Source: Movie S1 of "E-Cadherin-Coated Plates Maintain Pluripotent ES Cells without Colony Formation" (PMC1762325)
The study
The authors grow feeder-free mouse embryonic stem (ES) cells on plastic coated either with conventional gelatin or with a fusion protein of the E-cadherin extracellular domain and the IgG Fc domain (E-cad-Fc). They compare adhesion, morphology, behaviour, growth and ES cell features on the two surfaces.

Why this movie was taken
It is the conventional-surface condition of a pair of time-lapse films; the other film shows cells on E-cad-Fc. Here EB3 mouse ES cells are on dishes coated with 0.1% gelatin. It is a single greyscale panel of transmitted light, apparently phase contrast, with no fluorescent marker; cells appear as bright-edged objects on a dark background. The frames carry no label, clock or scale bar, and frame interval, total duration and scale are not stated. Whether LIF was present is not stated for the movie. Identification rests on the caption and file order. The file has 345 frames, of which about 115 are distinct, so many are repeats.

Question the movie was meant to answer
How do ES cells on gelatin behave over time, in shape, movement, number and position relative to one another?

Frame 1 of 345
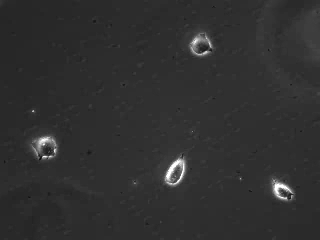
Mouse ES cells are balancing two kinds of adhesion here: integrin grip on the gelatin, which serum proteins or the cells' own matrix may reinforce, and E-cadherin binding between neighbours. In other ES cultures on gelatin, E-cadherin links to cortical actin through catenins and holds daughters together, so single cells grow into compact, domed colonies, while LIF-STAT3 signalling helps maintain self-renewal. Gelatin offers no cadherin ligand, so a lone cell can use E-cadherin only if it meets another cell or divides. The film therefore tests whether these cells stay single and roam, or gather and proliferate into colonies.

At the start, four cells sit well apart, none touching another, so cell-cell junctions cannot yet be shaping them. All appear attached but weakly spread: their bright phase halos indicate thick bodies, and only short points reach onto the substrate. Two cells are compact and angular, with several small corners that are probably local adhesion sites pulled taut by cortical tension. The other two are elongated; one tapers to a single tip, and the other has small protrusions at both ends. That shape suggests polarised actin activity, but a tip could be a leading protrusion or a retracting tail, and one frame cannot show which, or whether any cell is moving.

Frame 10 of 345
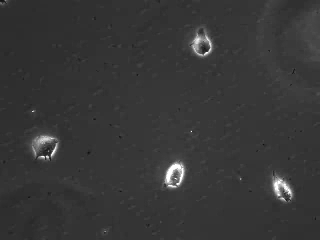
The cells are probing the gelatin without yet travelling: all four remodel their edges while their bodies stay almost in place, with no contacts or divisions. The upper cell first sends out a thin spike, then a blunter, phase-dark lobe from the same side, probably as branched actin widens a filopodium-like extension. The left cell extends an arm on one side, then loses it; it ends with a broad, smooth edge opposite several thin spikes, which could be filopodia or retraction fibres still stuck to the substrate.

The central cell draws in its tapered tip and grows small corners at the other end, so that tip was not a lasting front. The rightmost cell lengthens into a spindle. Such short-lived polarity suggests that local Rac-driven protrusion and Rho-myosin contraction are competing, with integrin attachments too brief to fix a direction. A structure appearing at the field's far corner may be the edge of a fifth cell.

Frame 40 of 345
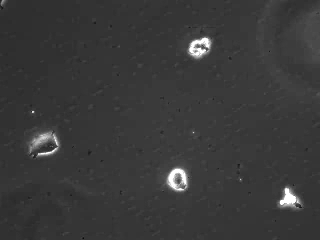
Two cells have shifted from probing with spikes to strong contraction and blebbing. The rightmost cell changes first: it shortens from a spindle, briefly trails a thin process, then becomes bright and knobbly, ending with rounded lobes and little spread area. The upper cell stays angular through several rounds of corner remodelling, then develops bright bulges and abruptly pulls in its points, becoming a thick, lobed body. Probably Rho-ROCK-driven myosin tension overcomes weak integrin anchorage, and pressure pushes membrane off the cortex as blebs.

This could be reversible contractile blebbing, cell division or early apoptosis; irregular lobes do not show cleavage into two daughters, and re-spreading or fragmentation would help decide. In other work, human ES cells bleb vigorously when dissociated, which is attributed to ROCK-myosin hyperactivity, while mouse ES cells bleb before attaching but less extensively (PMC6414319).

The left cell stays spread, extending and withdrawing spikes from changing places, while the central cell changes its tip and rounds slightly. No cells meet, and displacement remains small.

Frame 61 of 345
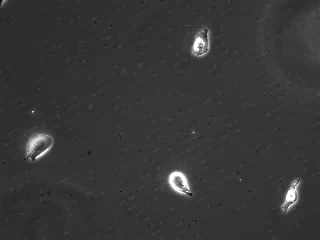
The two blebbing cells recover, so their contraction was reversible: both flatten out again without fragmenting or leaving two daughters, which argues against early apoptosis and completed division. The rightmost cell loses its knobs, stays compact for a while, then stretches quickly into a spindle gripping at both ends. The upper cell smooths more gradually, puts out points at opposite ends, then widens one into a thin, phase-dark lobe while its thick body stays behind. Probably actin and ezrin-family linkers rebuilt the cortex under the blebs, Rho-myosin tension eased, and Rac-driven actin could again push against new integrin attachments.

The central cell, smoothly oval for most of this interval, grows a single tapered tip late on. The left cell extends a process and shortens it again, while its opposite end rounds off. With four cells still apart and barely displaced, these cycles of spreading and contraction cannot be caused by direct contact between them; so far they bring shape change rather than sustained migration.

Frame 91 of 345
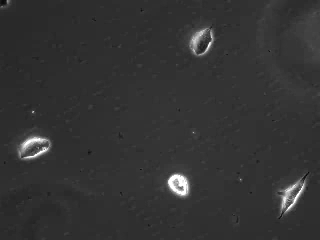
The cells are now diverging, as spreading wins in some and contraction in another. The rightmost cell stretches into a longer, flatter spindle, then puts out a third process from its flank while its blunt ends narrow into fine points. That suggests a new protrusion site formed while the old ends stayed anchored, leaving the cell pulled three ways, with little net travel.

The left cell comes nearest to a migratory step: it extends a long process, which thickens as the body shifts slightly the same way and absorbs it. Probably the tip's integrin attachments held long enough for myosin to draw the body forward. The upper cell loses its thick, bright centre and flattens between two points.

The central cell does the opposite. Its tip thins to a thread, a speck seems to stay behind as the thread goes, and the body rounds up brightly. This fits a retracting tail losing its grip, though mitotic rounding is possible. No cells meet or divide.

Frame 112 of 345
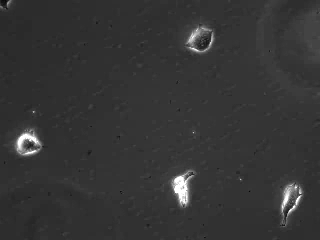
The central cell now goes through the contractile blebbing its neighbours showed earlier: its bright, rounded body becomes lobed, then pushes out a phase-dark process that thickens while the body stays knobbly. Probably local actin assembly and new integrin grip can restart before myosin tension fully eases. With no cleavage visible, the mitotic explanation for its rounding looks less likely.

The left cell completes its apparent migratory step by shortening from behind. Its front briefly sends out another thin process and then holds a little farther out, while its trailing end draws in by roughly a quarter of the cell's length, carrying a small bleb-like bulge for a time. Probably myosin pulled the rear in once its attachments released. The gain is not extended: spikes appear on different sides before the cell becomes compact, with fine threads that may be retraction fibres. The rightmost cell first keeps its three-way stretch, then withdraws the flank process and long upper point as its opposite end extends, shifting the body slightly that way. The upper cell trades its two-ended shape for several corners.

Polarity is thus repeatedly reset, probably because adhesions seldom last. The four cells remain single and undivided, with only small net travel.

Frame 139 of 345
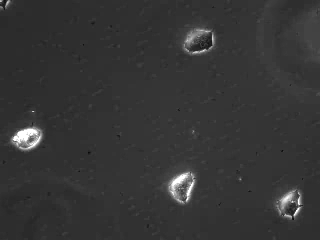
The left cell fails to turn widespread probing into stable spreading, and contraction wins. From its compact state it sends short spikes out around its rim. Several lengthen in different directions beyond its former outline, so at least these are probably actin-driven protrusions, not just the retraction fibres I suggested earlier. None widens into a lasting lobe; nearly all withdraw, and the body rounds up brightly with small bulges at one end. Blebbing under myosin tension is likely, as in the other three cells, though mitotic rounding remains possible.

The central cell recovers, confirming that its contraction was reversible. Its knobs smooth out, and it spreads into a half-moon whose inner edge straightens between two tips, probably an actomyosin bundle held taut between adhesions.

The rightmost cell reels in its long lower process and becomes compact and many-cornered, while the upper cell stays spread, broadening slightly. The cells are cycling out of step, so a shared trigger is unlikely, and all four remain single with little net travel.

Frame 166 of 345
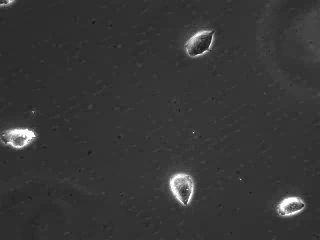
The left cell turns contraction into a small displacement. Its bright body first pushes out two blunt lobes, then flattens between points at opposite ends, so its rounding was reversible and, with no cleavage, mitosis now looks unlikely. It soon contracts into knobs again, but a phase-dark process extends from the outward side and the body follows, leaving a lumpy rear. Probably actin-driven spreading at that front gained enough integrin grip for myosin to pull the cell along, while the rear stayed contractile.

The other three simplify their outlines with little travel. The central cell loses one of its two tips; its taut straight edge bows outward into a teardrop, as expected if the anchorage stretching that edge was released. The rightmost cell withdraws most of its spikes, passes through a pointed spindle and ends as a smooth oval. The upper cell narrows to a lens between two points, probably keeping its firmest adhesions. All four remain single.

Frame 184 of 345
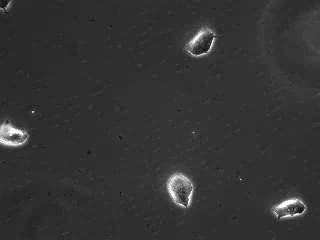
The left cell extends the step it began earlier, making this the most sustained directional movement so far. Its knobbly rear smooths as the blebs subside, forms small points that come and go, and draws in behind the body by a fraction of a cell length. Probably myosin pulls the rear in as its integrin attachments release, while the front holds. That front now lies outside the field, so its protrusion can only be inferred, and a new bulge on one flank may mean the direction is already wavering.

The rightmost cell re-spreads from its oval into a crescent, its edge drawn into a concave arc between two tips, as in the central cell earlier. The outer tip then blunts while the opposite end forms several corners, so this anchorage was also brief. The upper cell holds its lens shape until late, then broadens at one end. The central teardrop only widens slightly, keeping its single tip.

The object at the far corner is at first blunt, bright and lumpy, then flattens and extends a pointed process. It had shown a similar point earlier, so this cycle of contraction and re-spreading supports a fifth cell. No cells meet or divide.

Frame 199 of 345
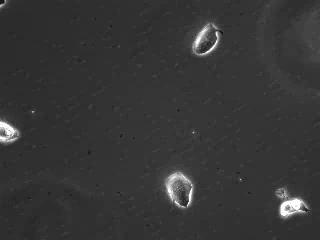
The rightmost cell swings abruptly from spreading to contraction. It first draws one end into a pointed corner and humps up its upper edge. A bright bulge then appears on that edge while the body is still spread. Next the body pulls in the corner and rounds into bright lobes, keeping a phase-dark tip at the opposite end. The bulge becomes a pale, granular knob, seemingly joined by a narrow neck. Probably myosin pressure forced cytoplasm out through a weak spot in the cortex as an unusually large bleb. Shedding of a fragment, early death or debris sticking to the cell remain possible; the knob is too small and pale to suggest an equal daughter.

The left cell's rear tapers and follows its unseen front farther out of the field, so its directional movement persists. The upper cell reels in one point, shifts slightly the other way, and late on puts out a small phase-dark hook, probably new actin protrusion. The central cell's single tip blunts, with little travel. No cells meet.

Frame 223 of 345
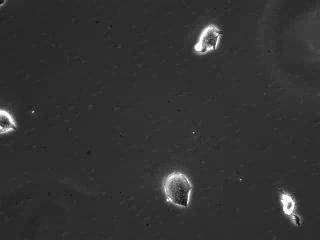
The rightmost cell stays contractile but keeps trying to spread. It flattens briefly into a triangle, contracts again into bright lobes, then pushes out a phase-dark process that ends as a granular tip on a narrow neck. On the opposite side, the pale knob lengthens, and the body shifts to end in a point where the knob had been. Its apparent absorption argues against debris or a shed fragment, and suggests cytoplasm that stayed connected while the cortex recovered.

The left cell's outward run falters. Its rear rounds up, slides sideways, and forms a small dark point facing back into the field, probably because its unseen front lost grip or polarity.

The upper cell withdraws its hook, narrows between two points, then abruptly forms a bright spherical bulge at one end, probably a bleb, while corners opposite hold a taut edge. The central cell stays spread, widening its single tip into two corners. Contraction thus recurs in cells that had recovered, with no contacts or divisions.

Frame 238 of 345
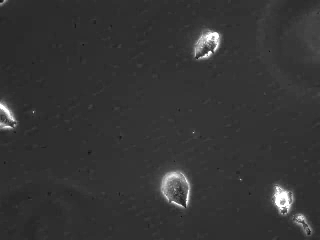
The rightmost cell now appears to tear in two. The granular tip I read as a process first stretches into a long, pointed extension while the body stays bright and contracted. The neck then gives way quickly: the tip rounds up beyond a gap, then elongates and shifts farther away. Probably the tip's integrin grip outlasted the neck under myosin tension, leaving a cytoplasmic fragment with enough actin machinery to change shape by itself. Anucleate fragments of other cells can bleb actively (PMC4552846), and blebbing human ES cells can pinch off cytoplasm (PMC6414319). The unequal sizes and irregular lead-up argue against normal division: in the companion film on E-cad-Fc, dividing cells first become smooth, bright spheres and then pinch into similar halves. Still, no nucleus can be assigned here, so unequal cytokinesis remains possible, as does an unseen tether. The body stays knobbly and grows new granular knobs, so injury or early death is again a concern.

The upper cell's blebbing spreads from one end along most of its margin. The end that blebbed first then smooths and grips with a point, while blebs persist at the other end. The left cell's inward point persists, and the central cell merely remodels one corner.

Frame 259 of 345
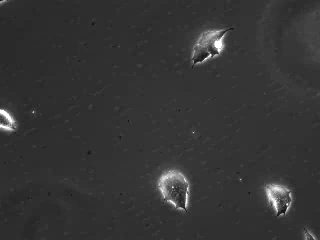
The rightmost cell recovers after the split, which weakens my concern about injury or early death. Its bright, knobbly body smooths, fans out on the side away from the separated piece and flattens into a many-cornered shape, probably as myosin tension eases and actin pushes against fresh integrin grip. The piece is vigorous too: it quickly stretches into a spindle covering about half the body's area, with a thin, dark process pointing back toward the body, then moves steadily away until only its tapered rear remains in view. That process could be a retracting tail or the remnant of a tether. So large and active a piece keeps unequal cytokinesis open, although neither part passed through the smooth sphere of a normal division, and cytoplasts without a nucleus can also polarise and migrate (PMC7500557). Without a visible nucleus, neither is settled. If they are daughters, they separate rather than cohere.

The upper cell flattens between several points, then rapidly extends a long spike while a bright bulge, probably a bleb, forms on its flank, so protrusion and contraction coexist. The central cell adds small corners with little travel; the left cell barely changes.

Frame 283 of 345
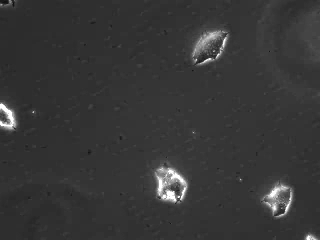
The central cell reverses its polarity after a long spread phase. It holds its single-tipped teardrop at first, then quickly pulls in the tip. That end becomes bright and lobed, probably blebbing as myosin tension rises once the anchorage fails. As the tip goes, a phase-dark spike appears on the opposite side; by the end, that side carries a broader, angular protrusion and the body has shifted slightly toward it. Probably Rac-driven actin assembly has restarted where contraction is weakest, turning the old front into a contractile rear.

The upper cell does the opposite: its flank bulge shrinks and disappears, supporting a reversible bleb, and its long spike shortens into a smooth lens held at two ends. The rightmost cell stays spread, then late on draws out a point toward the central cell, still far beyond reach, so attraction need not be involved. The separated piece loses its tapered tail and ends bright at the field edge, suggesting tail retraction or rounding. No cells meet, and no new division is visible.

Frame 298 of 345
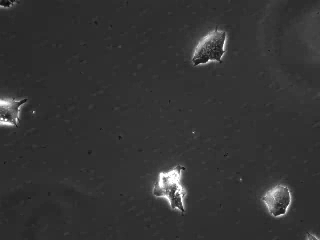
The central cell fails to keep its reversed polarity. Its lobed former front stretches into a dark, tapered tip again, while the end that had been protruding contracts into bright lobes. A bright seam briefly runs along the body but vanishes without cleavage, so it was probably a fold or ridge. A hooked process then grows from the contracted end and a lobe widens on one flank, leaving the cell pulled three ways. Probably several actin fronts compete and none anchors firmly enough to dominate.

The left cell now spreads back into the field: a small knob becomes a pointed process, and the body flattens behind a taut concave edge between two tips. Its outward run has therefore stalled or reversed.

The rightmost cell lengthens its point toward the central cell, then withdraws it and smooths, further weakening the case for attraction. The upper cell swaps its long tip for several corners. The separated piece dims and regains a thin point, so its brightening was transient. No cells meet.

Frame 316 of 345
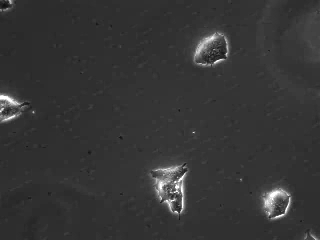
The central cell resolves its three-way pull, as the end that had contracted becomes its broadest spread region. The bright lobes there flatten quickly into a thin sheet, which then widens more slowly into a fan with a taut edge between two tips. The flank lobe merges into this triangular shape. Probably myosin tension eased and Rac-driven actin spread the sheet until new integrin attachments held its corners. Its reversed polarity was therefore interrupted rather than lost, although the opposite tip, now blunter and ending in a thread, still anchors the cell and limits travel. Bright granules in the body could be vesicles or membrane folds.

The left cell withdraws both inward tips and becomes compact, then rapidly sends one thicker process back into the field, so its inward probing persists. The upper cell rounds off its corners before regaining a short concave edge. The rightmost cell becomes slightly more compact, with fine spikes on one flank. No cells meet or divide.

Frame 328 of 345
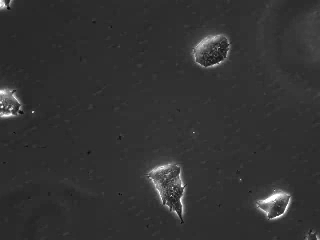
The central cell consolidates its spreading instead of travelling. Its bright granules and a brief bright ridge fade as the body flattens into an even, dark wedge, so many were probably folds or thick spots rather than lasting vesicles. The taut edge of its fan then bows outward: one corner pulls in, while the other briefly lengthens into a spike and shortens. This fits lost corner anchorage, perhaps with actin pushing the edge out. A small flank spike fails to widen, and the opposite tip remains drawn out, probably still adhering and limiting travel.

The rightmost cell quickly turns its spiky flank into a blunt knob, then a point between taut edges. It faces the central cell again, so cueing cannot be excluded, but the gap remains wide and an intrinsic protrusion site is enough to explain it.

The left cell withdraws its inward process, leaving two corners, while the upper cell loses its concave edge and becomes oval. No contacts or divisions appear.

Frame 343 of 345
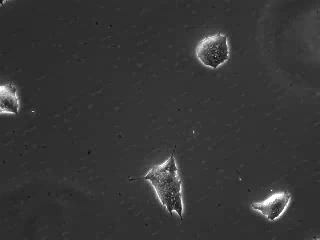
The central cell renews protrusion from its broad end. One corner lengthens a spike, shortens it and extends it again, while the other grows a point whose base widens and whose tip thins to a thread. The bowed edge between them becomes concave again, probably because fresh integrin grip at both corners lets cortical actomyosin pull it taut. The opposite tip shortens slightly and forks, so rear anchorage may be loosening, but the body barely advances.

The left cell briefly extends a spike from one corner, then withdraws both corners. The rightmost cell's point forks, then merges into a single tapered tip, and the upper cell trades its oval for a rounder shape with corners. The separated piece almost leaves the field.

Near the film's end, no cells have met or formed a colony, and the ambiguous split is the only visible gain in number. The upper, central and rightmost cells end within about a third of a cell length of where they began, so their movement has been repeated polarity resetting. The left cell is the exception: its visible part lies more than one and a half cell lengths from its start.

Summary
Single mouse ES cells on gelatin behave as small mechanical systems. Actin pushes out spikes and lobes, integrins probably anchor them, and myosin tension pulls them back. Four separate cells, with a probable fifth at the field's corner, first probe in place (frames 1-10). Two then contract and bleb (by 40) and re-spread (by 61). The central cell rounds (91), blebs (112) and recovers (139), so contraction is usually reversible and out of step between neighbours. The left cell makes the most sustained movement: it steps outward with pauses (61-199), partly leaves the field, then falters (223), slides sideways along the field's edge and probes back inward (298-316). The rightmost cell forms a large knob (199), then apparently splits unequally (238). Both parts spread, and the piece moves away (259). The central cell reverses polarity (283), is pulled three ways (298), and ends as a broad wedge with fine spikes (316-343). Polarity thus resets repeatedly, probably because few adhesions last. No cell meets another, so direct contact cannot explain this cycling.

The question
The movie answers partly. Shape is clearly dynamic: individual cells switch between spindle, compact, blebbing and spread forms (frames 40, 61, 91, 199, 283). Movement is mostly local: the upper, central and rightmost cells end within about a third of a cell length of their starting points. The left cell is displaced by more than one and a half cell lengths, and the separated piece departs (259-343). Number rises by at most one, through the ambiguous split at 238. In the companion E-cad-Fc film, dividing cells become smooth, bright spheres and pinch into similar halves, and about six cells become more than twenty over a similar number of images; no cell here passes through such a sphere. The cells stay apart throughout, so no colony forms (compare 1 and 343). With few cells, a small field and unstated frame intervals, the films cannot compare proliferation rates. This film also cannot show whether colonies would form later, nor, alone, whether gelatin causes this behaviour.

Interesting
First, blebbing reverses and recurs without cell contact. This could mean actomyosin tension is intrinsically unstable under weak anchorage; in human ES cells, laminin acting through integrin and focal adhesion kinase reduces blebbing (PMC6414319). I am confident of the reversibility, less so of the mechanism. Myosin and F-actin reporters, with ROCK or myosin inhibition and laminin in place of gelatin, would test it.

Second, the rightmost cell's split yields two active parts (238-259), the piece covering about half the body's area. It could be unequal cytokinesis or a motile cytoplasmic fragment; the lack of mitotic rounding leans against normal division, but I cannot choose. A histone reporter would show whether both parts contain nuclei, and a membrane label would reveal any tether.

Third, all three cells that stay in view spread more by the end, mostly after about 240. The upper and central cells roughly double their covered area, and the rightmost gains about half despite losing the piece. They could be growing through the cell cycle, strengthening adhesion on deposited matrix, or starting to differentiate. The larger footprint is clear, although shape fluctuates; the cause is a guess. Volume measurements, a FUCCI cell-cycle reporter, fibronectin and paxillin staining, and an Oct4 or Nanog reporter would separate these.

